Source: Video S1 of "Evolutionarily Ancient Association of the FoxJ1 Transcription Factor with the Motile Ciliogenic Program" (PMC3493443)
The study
The authors look for FoxJ1, a regulator of motile cilia formation in vertebrates, in other eukaryotes and test what it does outside vertebrates. In the planarian flatworm Schmidtea mediterranea, whose ventral epithelium carries multiciliated cells, they knock down its four foxJ1 genes by feeding worms dsRNA.

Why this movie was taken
To compare how live worms move under different treatments. Whole worms are filmed from above against a dark background, with no fluorescent marker. The movie is a series of labelled clips, with the treatment printed at lower left: wild type ("C4 wildtype, control"), foxJ1-1(RNAi), foxJ1-4(RNAi) and ift172(RNAi) ("Smed-IFT172 RNAi"). ift172 encodes a component of intraflagellar transport, the system that builds cilia, and its knockdown is a reference treatment. RNAi worms in the study received three feedings; the day of filming is not stated. Frame interval, playback speed and scale are not given, and many frames are repeats.

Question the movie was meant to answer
How do the worms move and what is their body shape in each treatment, and do the treatments differ?

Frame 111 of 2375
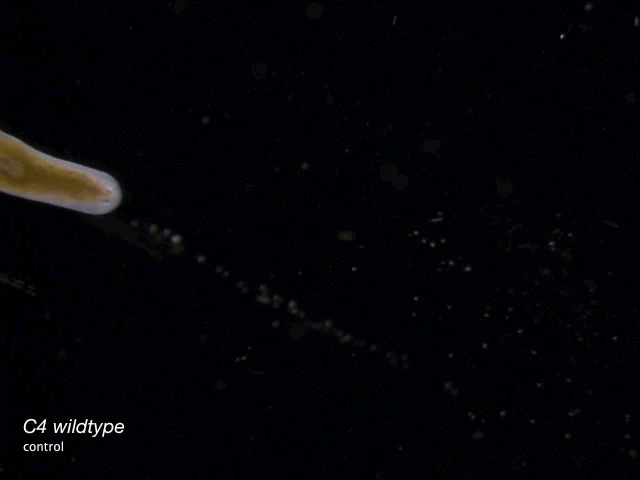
The animal is a planarian, which normally travels by gliding: multiciliated cells of its ventral epithelium beat against a layer of secreted mucus and carry the body forward, while body-wall muscle steers and sets its shape. In planarians that lose ciliary drive, muscle can take over and move the worm by waves of contraction or inching, so gait and outline give an indirect readout of the cilia. The experiment asks whether foxJ1 genes are needed for this drive, as expected if FoxJ1 switches on the genes for motile cilia here as it does in vertebrates. ift172 knockdown, which disrupts cilium assembly itself, shows what ciliary failure looks like.

This untreated control has its head and front body in view, with two small pigment-cup eyes close to the rounded tip. The brown interior is probably mostly the branched gut, the paler rim is tissue outside it, and the lighter patch farther back may be the pharynx. The body-wall muscle holds the head extended, and the margins are smooth, with no constrictions or ruffles, as expected of a gliding worm. A single frame cannot show movement, however, and the cilia are not resolved, so gliding still has to be seen.

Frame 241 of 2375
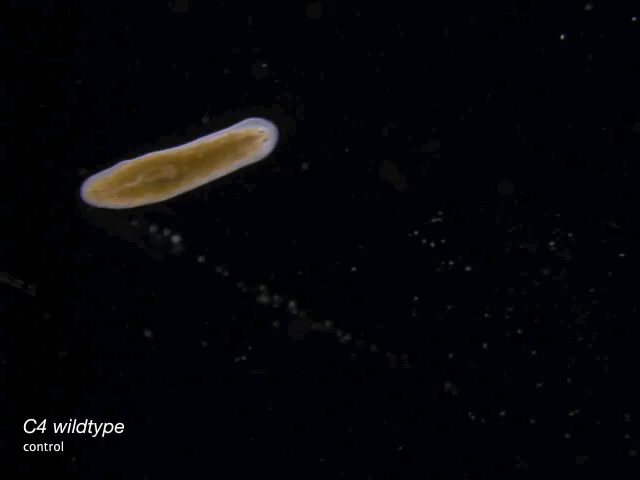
The control worm is gliding: its whole body moves forward over the fixed specks on the substrate while muscle steers it. Once the tail is in view, head and tail advance together, with no travelling constriction and no cycle of stretching and hauling up the rear. This is the gait expected when ventral cilia push along the whole underside, although the cilia remain unresolved and brief contractions between sampled frames cannot be ruled out.

The head turns first, toward the worm's left, and the trunk follows, becoming briefly concave on that side before straightening. Longitudinal muscle probably shortens more on the left, redirecting the ciliary thrust. The head margin also dimples briefly and then rounds out again, probably a local muscle adjustment during steering. The worm ends slightly longer and slimmer, a modest change consistent with straightening out of the turn.

The pale patch is now an elongated midline structure behind the middle of the body, strengthening its identification as the retracted pharynx.

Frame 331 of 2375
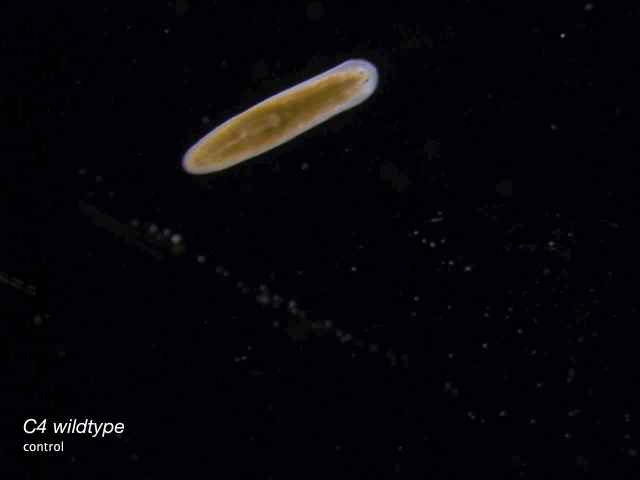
The control worm keeps gliding and gently steers left, covering roughly half a body length while its axis swings a little further that way. Head, pharynx and tail move forward together throughout, and body length changes by only about 5%. Inching would require the body to shorten and lengthen repeatedly as the ends alternately anchor, so this supports propulsion spread along the underside, as a field of beating ventral cilia would provide.

Muscle is mainly refining the outline: the slightly uneven left flank smooths, and the trunk straightens and slims, with the tail tapering behind. This probably reflects relaxation of longitudinal muscle after the turn, with some circular tone, rather than a propulsive wave.

Late in the interval the worm really does speed up, to more than one and a half times its earlier pace, while particles drifting in the water keep an even pace, so playback is not the cause. The length does not pulse as it accelerates, so faster or better-coordinated ciliary beating is the likelier source than muscle, though the cilia are not resolved.

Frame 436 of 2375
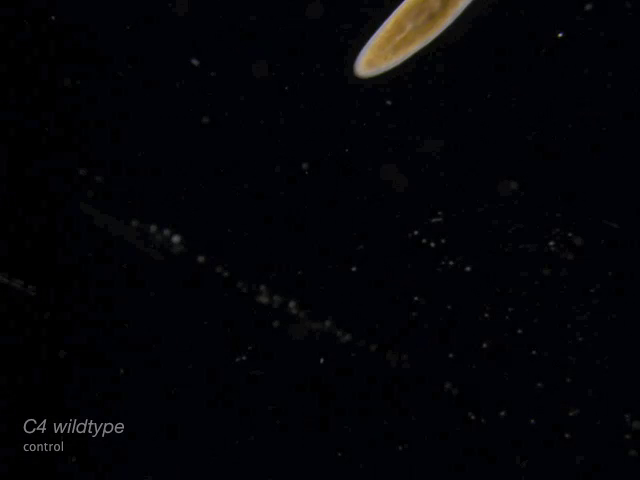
The control worm surges ahead, then makes one more left turn and glides out of view, with its cilia probably pushing throughout while muscle redirects the body. The front bends left, the left flank becomes briefly concave, and the rear trunk then follows onto the steeper course. The pharynx and tail advance steadily, and no constriction passes down the visible body. The head starts to leave midway through, so whole-body length can no longer be checked.

Tail pace first peaks at roughly twice the worm's earlier cruising rate, then falls to about half that peak around the turn and as the front leaves view, and partly recovers. The low point is close to the earlier cruising pace, so it is the end of a burst as much as a braking. Free particles in the water keep drifting at a fairly even pace, so repeated frames are unlikely to explain either change. Ciliary beating may have risen and relaxed, or bending may have turned some thrust away from the tail's path; the cilia are not resolved, so these cannot be separated.

This control provides a baseline for the knockdowns: a smooth, elongated worm that travels while changing shape mainly to steer.

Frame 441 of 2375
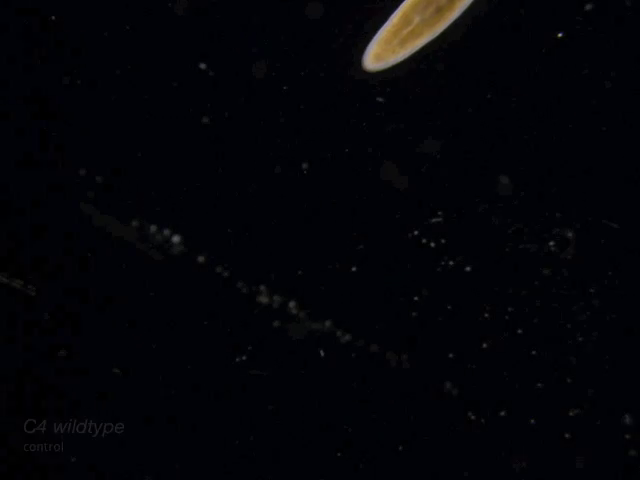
The control worm is still gliding out of view, and little else changes in these few frames. Its tail advances a short way along the body's existing course, keeping its smooth, rounded outline. No pinch or bunching appears in the visible rear, so the tail does not seem to be hauled up by a local contraction. That fits cilia continuing to push beneath the rear while muscle simply holds its shape, although so brief a view of the tail alone cannot exclude slow muscle work farther forward.

The dimming is the clip fading out, not a change in the animal. The control therefore ends as it travelled, with no stop or switch to inching seen in the sampled frames, which leaves the gliding baseline for the knockdowns unchanged.

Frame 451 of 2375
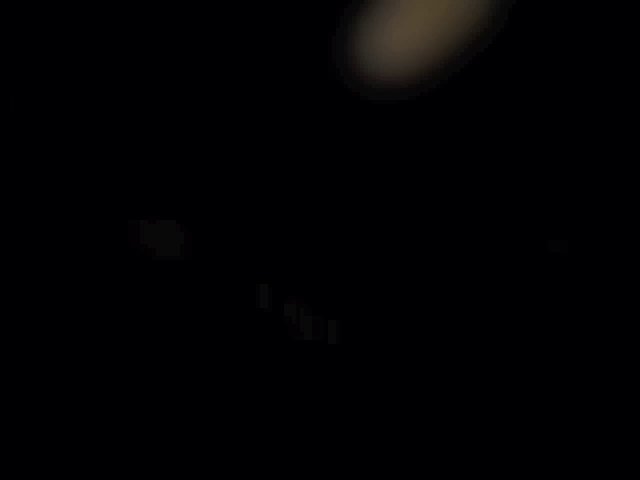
The control worm shows no resolvable change in gait here: the clip fades and blurs out while its tail is still in view. Early in the interval the tail barely shifts and keeps its smooth, tapered outline, so there is no sign of body-wall muscle bunching the rear or hauling it forward.

The tail then seems broader and blunter and its tip seems to slip back, which in a living planarian could suggest longitudinal muscle shortening the rear. The debris on the substrate smears into broad patches at the same time, however, so this is loss of focus in the closing transition rather than a contraction or reversal. The final frames look essentially the same, but with so little detail they cannot show whether the cilia are still driving the worm. The control baseline therefore rests on the earlier, sharp views of gliding.

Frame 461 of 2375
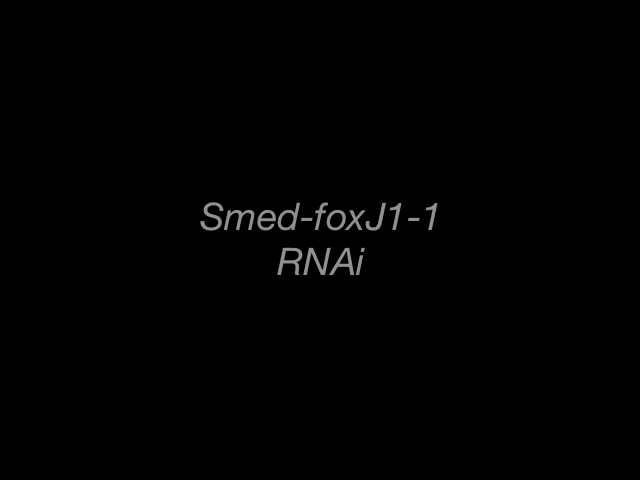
No worm is visible once the control fades out, so this interval adds nothing about gait; the title introduces the next treatment, foxJ1-1(RNAi). In these animals, dsRNA taken up by feeding should have lowered foxJ1-1 mRNA. If this gene drives the motile-cilia programme in the ventral epithelium, its multiciliated cells should have fewer, shorter or poorly beating cilia, and the worm should glide less and rely more on body-wall muscle.

A normal glide would be harder to interpret. The other three foxJ1 genes might compensate, the knockdown might be incomplete, or cilia built before the feedings might persist until their proteins or cells turn over. The useful comparison will be whether head and tail still advance together with little change in length, as in the control, or the body shortens and lengthens as it moves.

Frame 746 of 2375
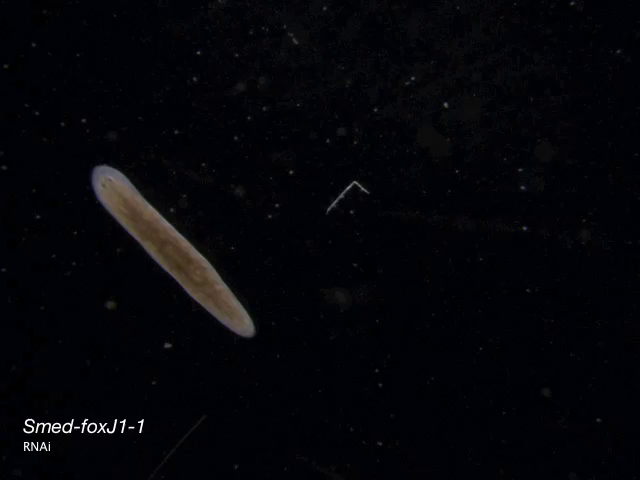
The foxJ1-1(RNAi) worm is gliding much as the control did, so its ventral epithelium probably still has enough beating cilia to propel it. Head and tail advance together throughout, covering a little over one body length in total; the tail is never held, and no pinch travels down the body.

Muscle steers the worm: the head swings to its right, the right flank becomes concave, and the trunk follows before straightening. The worm also lengthens by roughly a quarter, because the head slightly outpaces the tail. This happens in two stages. As the turn begins the body briefly shortens by about 6% and thickens a little, then stretches again and stays long. The whole field shifts at that same moment, so a jolt to the dish could have triggered the contraction, or it may simply belong to the bend. A single dip without a pause of the tail is not an inching cycle; the rest looks like circular muscle narrowing the body as longitudinal muscle relaxes out of the turn.

So far foxJ1-1 appears dispensable for gliding, or its loss is masked by another foxJ1 gene, partial knockdown or long-lived cilia. A subtle loss of cilia would not show here.

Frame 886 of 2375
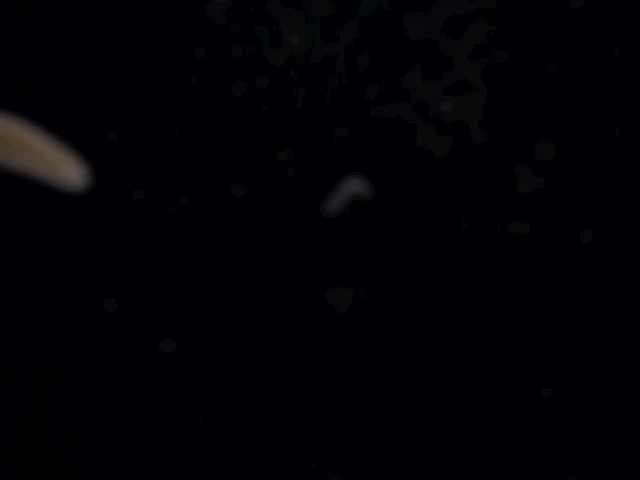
The foxJ1-1(RNAi) worm keeps gliding, steering left and out of view, so its ventral cilia are probably still supplying most of the push. The head first tips slightly to the right, then swings left. The left flank becomes concave, and the trunk and then the tail follow onto the new course, as expected when longitudinal muscle shortens on that side and redirects the thrust. The tail advances at every sampled step, slowing only modestly as the head swings left, and no pinch or bunching travels along the body.

While the whole worm is visible, its length stays within a few percent. The earlier lengthening is therefore not followed by re-shortening, which strengthens extension out of a turn over a slow inching cycle. The blunt tail at the end is the closing blur.

By gait and outline, this worm resembles the control. That argues against a severe loss of ciliary drive but cannot separate a dispensable foxJ1-1 from compensation, incomplete knockdown or persistent cilia.

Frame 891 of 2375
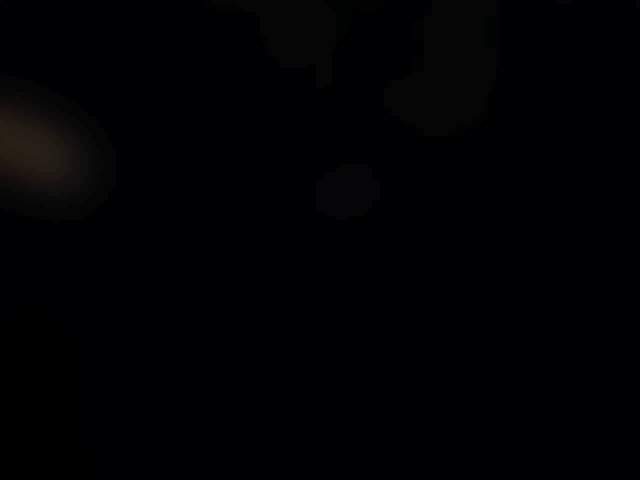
The foxJ1-1(RNAi) worm shows no resolvable change in gait as its clip fades out. Its tail, the only part still in view, keeps the same course and place but looks shorter and rounder. In a living planarian that could mean longitudinal muscle pulling the rear in, but the substrate debris spreads and merges in the same way, so this is the closing blur, as at the end of the control clip.

With so little detail, the tail cannot show whether cilia are still pushing beneath it. The case for near-normal ciliary drive after foxJ1-1 knockdown therefore rests on the earlier views, in which the worm glided and steered without an inching cycle. Those views show one worm's gait, so a partial loss of cilia that leaves enough thrust for gliding remains possible.

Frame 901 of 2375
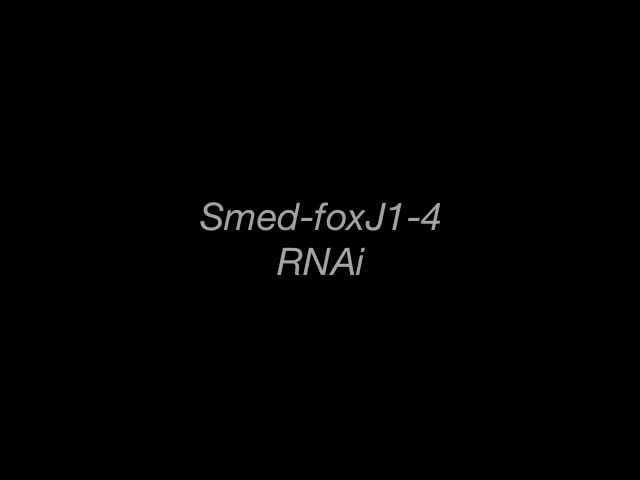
No worm is in view once the foxJ1-1(RNAi) clip has faded out, so this interval adds nothing about gait. The title introduces foxJ1-4(RNAi), in which dsRNA feeding should have lowered the mRNA of a different foxJ1 gene.

The four genes could share the motile-cilia programme or divide it, with one doing most of the work in the ventral epithelium. If the foxJ1-4(RNAi) worm inches or contracts in waves, foxJ1-4 is probably needed for ciliary drive and the remaining foxJ1 genes cannot fully replace it. Such a result would also suggest that three feedings can leave enough time for cilia to fail, making long-lived cilia a weaker explanation for the foxJ1-1(RNAi) worm's normal glide, although knockdown strength could still differ. If this worm glides too, redundancy, partial knockdown and persistent cilia all stay open, and the ift172(RNAi) worm becomes the key test of whether ciliary failure is detectable here.

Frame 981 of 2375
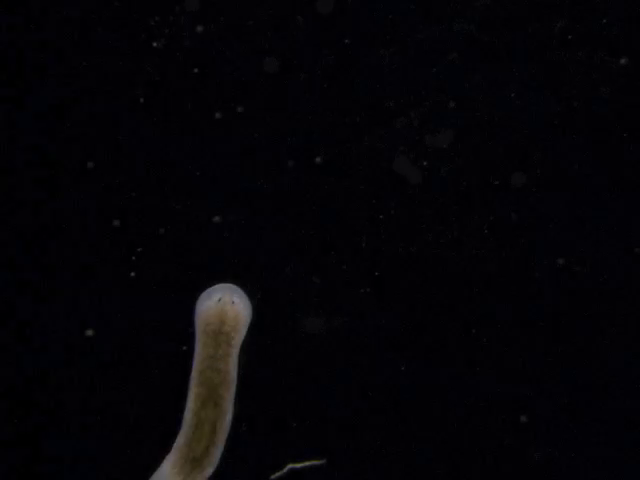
The foxJ1-4(RNAi) worm's body-wall muscle is holding an extended front body in a gentle bend to its left, but this first view cannot show whether cilia or muscle is moving it. The left flank is concave behind the head, so longitudinal muscle is probably shorter on that side. The rounded head is wider than the body just behind it. That narrowing could be relaxed head shape or circular-muscle tone, and without a later view it cannot be called a travelling contraction.

The visible margins are smooth, with no series of constrictions. Nor is the front obviously swollen. In planarians, ciliary failure can also cause fluid retention, because the protonephridia rely on beating cilia, so bloating would be a second sign of lost cilia. Its absence here is weak evidence, since the rear is out of view and swelling may appear later than gliding defects. The test is whether the body shortens and lengthens as it advances.

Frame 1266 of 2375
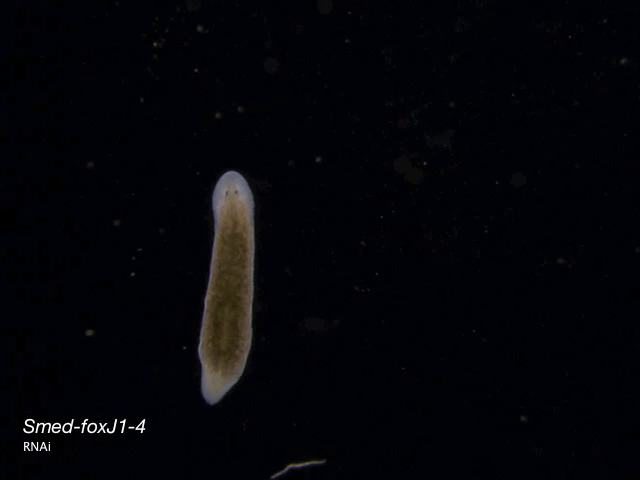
The foxJ1-4(RNAi) worm is moving largely by body-wall muscle, suggesting its ventral cilia no longer supply enough thrust for smooth gliding. Once its tail is in view it completes two reach-and-pull cycles: the front extends while the tail creeps or stays put, then the rear is drawn up. The body stretches and recloses each time, shortening by about 6–7% at each pull. It covers only about half a body length, several times less per movie frame than the control or foxJ1-1(RNAi) worm, though unknown playback limits that comparison.

A broad, shortened region forms near the head, passes down the trunk and reaches the rear, and a second follows it. The tail is pulled while the rear is slim and the trunk ahead is broad, and is held when the broad region arrives. Longitudinal muscle is probably shortening each region in turn while circular muscle slims the next, a tailward peristaltic wave. In planarians, peristalsis passing from head to tail is the muscular gait seen when cilia are disrupted (PMC9362985). The head's swing right, then left adds steering. No obvious bloating accompanies this gait, so any failure of protonephridial cilia is not evident.

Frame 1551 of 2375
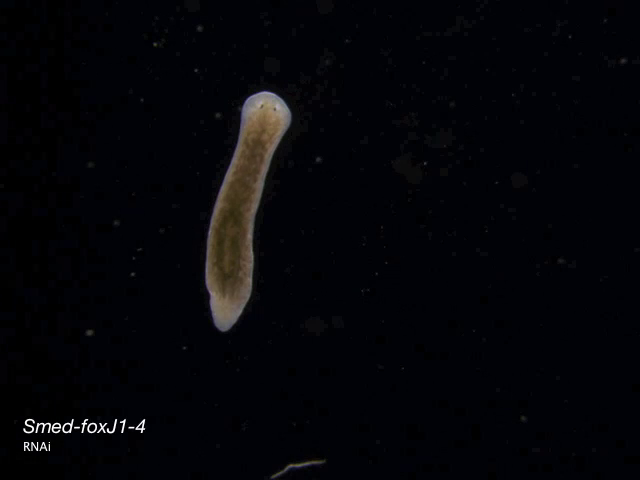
The foxJ1-4(RNAi) worm is still moving mainly by body-wall muscle, now in a repeated stop-and-pull pattern that strengthens the case for lost ciliary thrust. The head first bends right and reaches ahead while the tail barely shifts. The tail is then drawn up sharply, stays nearly still again, and makes a second large advance before slowing. Meanwhile the head edges forward, so the body twice stretches and recloses by about 5–8%; the bend makes that figure approximate.

The outline changes with these steps, and individual waves can be followed: a broad region starts near the head, moves through the trunk as the tail is pulled, and arrives at the rear as the tail is held with a shoulder ahead of it. The rear then slims to a smoother taper before the next pull. Longitudinal muscle in the broad region is probably hauling up the slim part behind it, with circular muscle extending the front. Steering alone is now unlikely, because the second pull comes with little change of course. Net progress is only about one-third of a body length. Residual ciliary beating remains possible, and no bloating is evident.

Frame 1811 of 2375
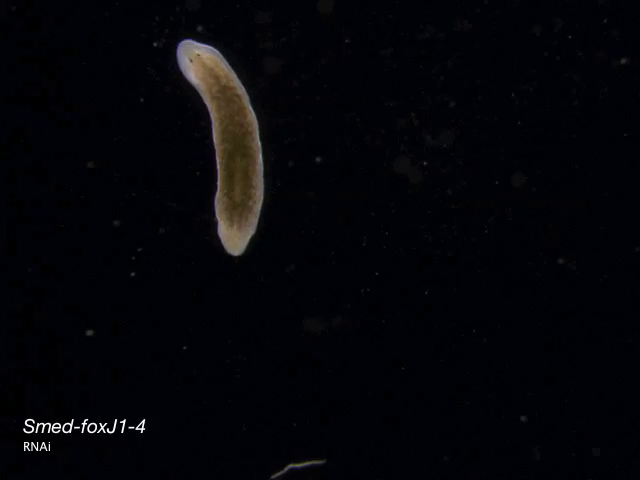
The foxJ1-4(RNAi) worm keeps hauling itself along by body-wall muscle, so weak ciliary thrust now looks like a persistent state rather than a passing pause. Its tail is held, jumps forward, is held for longer while the head swings left and back, then comes forward in one more sustained pull as the head turns left again. The body shortens by about 6% in the first pull and about 10% in the second, probably as longitudinal muscle contracts in the trunk ahead of a slim rear.

Broad regions again start near the head and move tailward, one for each pull, with waists and shoulders in the flanks marking their edges. Bending blurs the shape in places, but the waves can be followed to the rear. The pulls recur at a roughly regular spacing through this clip, as expected of a rhythmic muscular gait.

The longer hold coincides with head swinging, so searching or steering may explain part of it. Tail progress is again only about 30% of body length. Residual beating cannot be excluded, and swelling is still not evident.

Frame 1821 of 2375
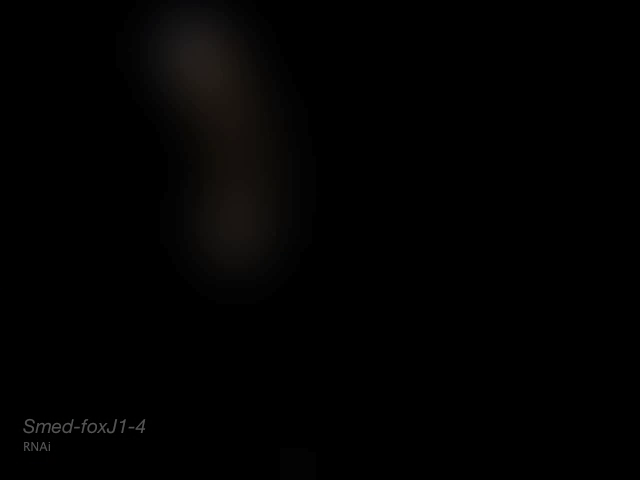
The foxJ1-4(RNAi) worm's head edges forward by only about 2–3% of body length while its tail stays in place, before the clip blurs out. That fits the start of another reach, with circular muscle probably thinning and extending the front while the rear is held. The step is too small, and the view too short, to count as a new cycle. The later broadening and apparent spread at both ends come from the closing blur, not from swelling or contraction.

The case for weakened ciliary thrust therefore rests on the repeated holds and pulls seen earlier. In these clips, the foxJ1-4(RNAi) worm differs from both the control and the foxJ1-1(RNAi) worm, suggesting that the remaining foxJ1 genes do not fully replace foxJ1-4 in the ventral epithelium. Gait cannot say whether its cilia are missing, short or beating poorly. The ift172(RNAi) worm can show whether failed cilium assembly gives a similar gait.

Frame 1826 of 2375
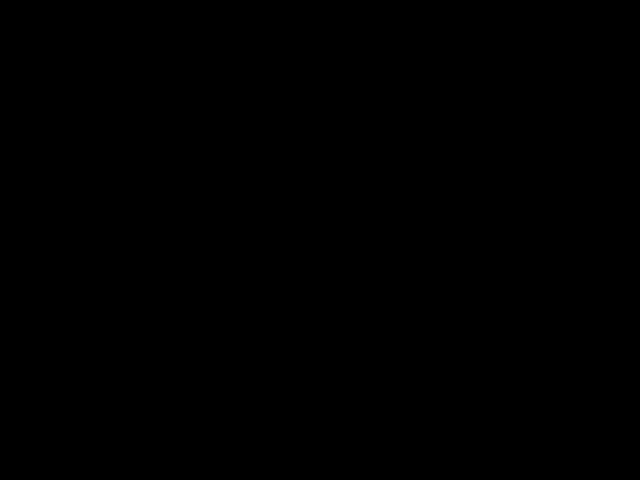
No worm is in view once the foxJ1-4(RNAi) clip has faded to black, so this interval adds nothing about its gait, and its disappearance is not a response of the animal. The comparison stands as left: one worm whose muscle repeatedly held and pulled up the rear, against two that glided.

What remains open is whether that gait really comes from failed cilia. Weak muscle coordination, poor mucus or a general decline after knockdown could also make a worm advance in fits. If loss of intraflagellar transport produces the same stop-and-pull movement in the ift172(RNAi) worm, a ciliary cause for foxJ1-4 becomes more likely. If that worm glides instead, either its own knockdown was too weak or too recent, or the foxJ1-4 gait needs another explanation.

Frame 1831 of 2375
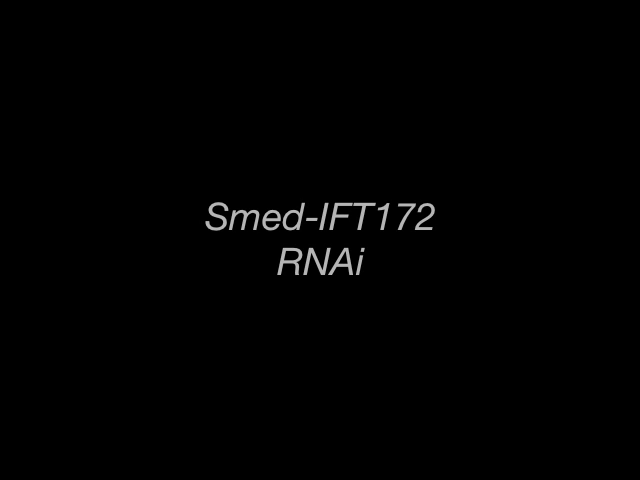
No worm is in view in this interval, so it says nothing new about gait; the title introduces ift172(RNAi), the reference for ciliary failure. In other ciliated organisms, IFT172 belongs to the IFT-B particles that motors carry along the axoneme, delivering building material to the tip. Without it, new cilia fail to form or stay short, and existing ones may shrink as their parts turn over.

This step lies downstream of FoxJ1: a foxJ1 knockdown should reduce expression of motile-cilia genes, whereas ift172 knockdown should block assembly even if those genes are on. A similar reach, hold and pull of the tail would therefore fit foxJ1-4 acting through cilia, though it would not show which ciliary step fails. A more severe gait could mean that foxJ1-4(RNAi) leaves some beating cilia, or simply that the two knockdowns differ in strength. Swelling would additionally point to failing protonephridia.

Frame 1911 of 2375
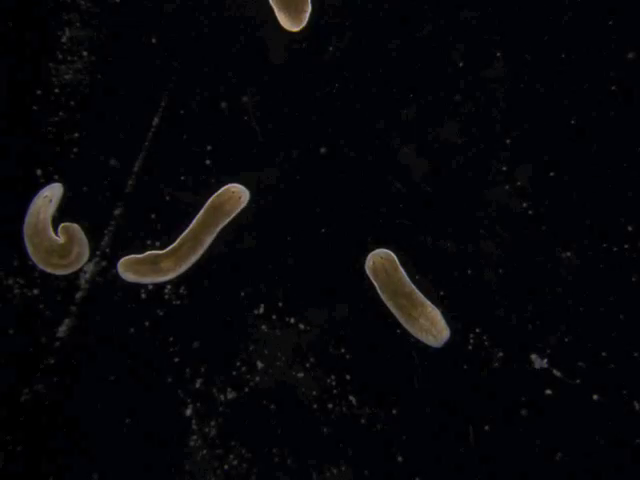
The ift172(RNAi) worms are holding themselves in varied bent and shortened shapes, so body-wall muscle is strongly active, but this first clear view cannot show whether cilia still move them. One worm is curled to its right, bringing its tail round toward its trunk, probably because longitudinal muscle is strongly shortened along that flank. Another bends left in its rear half, with an uneven inner margin. A third is nearly straight but stout, with a blunt rear instead of the control's taper, as expected if longitudinal muscle is contracted. Part of a fourth is in view.

These postures could belong to muscle-driven locomotion after cilium assembly fails, but turning or a reaction to disturbance could also produce them. No obvious blisters or gross swelling point to failing protonephridia, although slight fluid retention might contribute to the stout outline. Several worms now offer some replication; the test is whether their tails are held and pulled up like that of the foxJ1-4(RNAi) worm.

